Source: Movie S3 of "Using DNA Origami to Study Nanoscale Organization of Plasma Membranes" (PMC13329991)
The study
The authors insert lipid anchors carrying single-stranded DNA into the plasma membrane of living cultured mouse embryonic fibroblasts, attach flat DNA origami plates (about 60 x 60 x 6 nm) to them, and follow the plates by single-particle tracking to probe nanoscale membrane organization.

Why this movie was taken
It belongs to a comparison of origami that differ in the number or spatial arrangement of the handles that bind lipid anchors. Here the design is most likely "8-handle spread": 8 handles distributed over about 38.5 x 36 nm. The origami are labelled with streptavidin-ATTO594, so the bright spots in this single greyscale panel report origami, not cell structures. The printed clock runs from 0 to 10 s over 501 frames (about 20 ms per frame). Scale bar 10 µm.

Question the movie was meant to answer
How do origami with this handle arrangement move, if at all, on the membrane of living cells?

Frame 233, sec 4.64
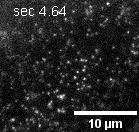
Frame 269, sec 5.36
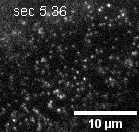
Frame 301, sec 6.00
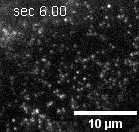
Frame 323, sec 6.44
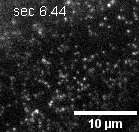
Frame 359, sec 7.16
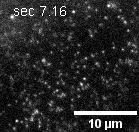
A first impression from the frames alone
A patch of label builds up over about 5 s and becomes one of the strongest lasting features. Frames: signal here is weak and variable at first, a grainy patch by about 5.4 s, multi-spotted at 7.1-7.8 s, bright at 8.0-8.6 s and still present at 10 s. Summary: the brightening is gradual. Single plates here change in one-exposure steps, so slow growth needs another process. Inference: a ruffle or protrusion entering focus, gradual recruitment of plates to a membrane domain such as an adhesion or endocytic platform, or a new cell-glass contact. The grainy interior favours many plates over one aggregate.

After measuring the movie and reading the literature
Bright patch brightens as separate spots come and go
A patch at the edge of the picture becomes roughly one and a half times as bright over about six seconds, mostly because separate bright spots (probably single DNA plates) appear there one after another, which also happens, with equal losses, elsewhere in the same movie.

What could not be settled comes first. The summed brightness of the patch does not by itself prove stepwise growth: steps fit better than a ramp, but with the correlated noise present, a smooth ramp imitates this in 5% of simulations. Membrane height, adhesion or endocytic markers were not imaged, there is no second movie of this design, and the census of events cannot separate landing, sliding in, rearrangement or blinking.

The first reader saw label grow at the right edge over about five seconds and reasoned that, since single plates switch in one-exposure steps, slow growth needs another process. The patch is real: its mean goes from 34-44 to 55-62 grey levels while the field median is flat. It does not start from nothing; a row of spots stood there at 0.3-2.6 s, thinned, and the site then refilled.

The inference from slowness fails at the level of spots. Averaged over 0.2 s, the 'grainy' patch resolves into separate spots. Of 13 local up-events, 10 are complete within a few frames; of 9 down-events, 6 are. While the patch grows, after 2.6 s, there are 10 ups and 6 downs. Fits give four spots early and eight late in 9 of 10 windows, although a simpler count of local maxima shows no clear rise. Spot width stays at 1.02-1.16 px, and the same fit detects a 0.6 px blur, so visible refocusing is unlikely. Not every change is abrupt: the brightest spot, at (130,63), grows over about 0.6 s, and one apparent arrival at 7.9 s may be rearrangement.

Nor is the site unique. About 2% of comparable discs gain as much and 1% lose as much. Among 49 field tiles of the same size, 4 have as many up-events and 7 as many down-events, and the whole field is balanced, 269 up to 264 down. The patch is busier than average, about twice, so a modest local preference remains possible. A horizontal band of gains passes through it (p = 0.02, chosen after seeing the map).

My reading, at about 0.75, is ordinary turnover of plates in a crowded region. Seen: spots appearing, staying and leaving. Untested: their identity as single plates, their source and any membrane cause. The paper reports stopping and confinement of single plates, mostly within 100 nm, and Figure 2c shows tracks of this cell without time; it does not describe local build-up. The other movies show 0 of 3 comparable gains, a weak comparison. Interest is low.

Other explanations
1. Ruffle, protrusion or new contact entering the TIRF field (about 0.07). For: the band x 88-138, y about 64 gains together over 5-10 s; strip test p = 0.02, post hoc. Against: sigma does not trend although a 0.6 px blur would be detected; onsets come at separate times. Not excluded: a height change that alters brightness without width. Needs a membrane or interference image; cannot be run.
2. A domain that traps or recruits plates (about 0.12). For: the site is multi-spot for most of 10 s and has about twice the average number of up-events (13 v 5.9). Against: 4 of 49 field tiles match it; losses are raised too (9 v 5.8); frame-to-frame fluctuation equals that of field pixels (0.86-1.06). Needs a marker; cannot be run.
3. One aggregate or spot switching on, or blinking (about 0.05): several separate spots speak against one aggregate; blinking is untested. An unusually bright pair makes the 7.9-8.7 s maximum.
4. Display, splice or drift artefact (about 0.01): distinct frames, flat median.

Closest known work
Nearest: PMC13329991 (source, opened): the same plates stop, are confined and move on; it does not follow multi-plate local density in time. PMC12508699 (opened, keyword passages): DNA origami tracked meeting cells, a fast population and a slowed, confined one attributed to receptor binding; receptor-targeted rods, not lipid-anchored plates. PMC9320997 (opened, keyword passages): maps confinement hotspots from overlapping zones; neuronal receptors. PMC8907216 (opened, keyword passages): receptor clusters as membrane protrusions; supports rival 1, in T cells. PMC12407846 (preprint) could not be opened. Left as new: only a description of one crowded spot in one cell filling over seconds; no new mechanism.

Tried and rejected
Step-versus-ramp BIC as main evidence: demoted after the correlated-noise null (5%). High/low-frequency ratio as a focus test: patch falls 0.82 to 0.5-0.7, field flat, but crowding lowers it too; replaced by multi-spot fits with a blur control. Local-maximum counts: noisy, 2-5, no clear rise, so they do not support the fitted rise from 4 to 8; they merge overlapping spots. Excess motion in the patch: none at one frame, up to 1.9x at 25 frames in 2-3 s. Transfer from the (113,76) patch: no spots followed between, not supported. Collapse of spots into one at 7.9 s: suggestive by eye, unresolved.

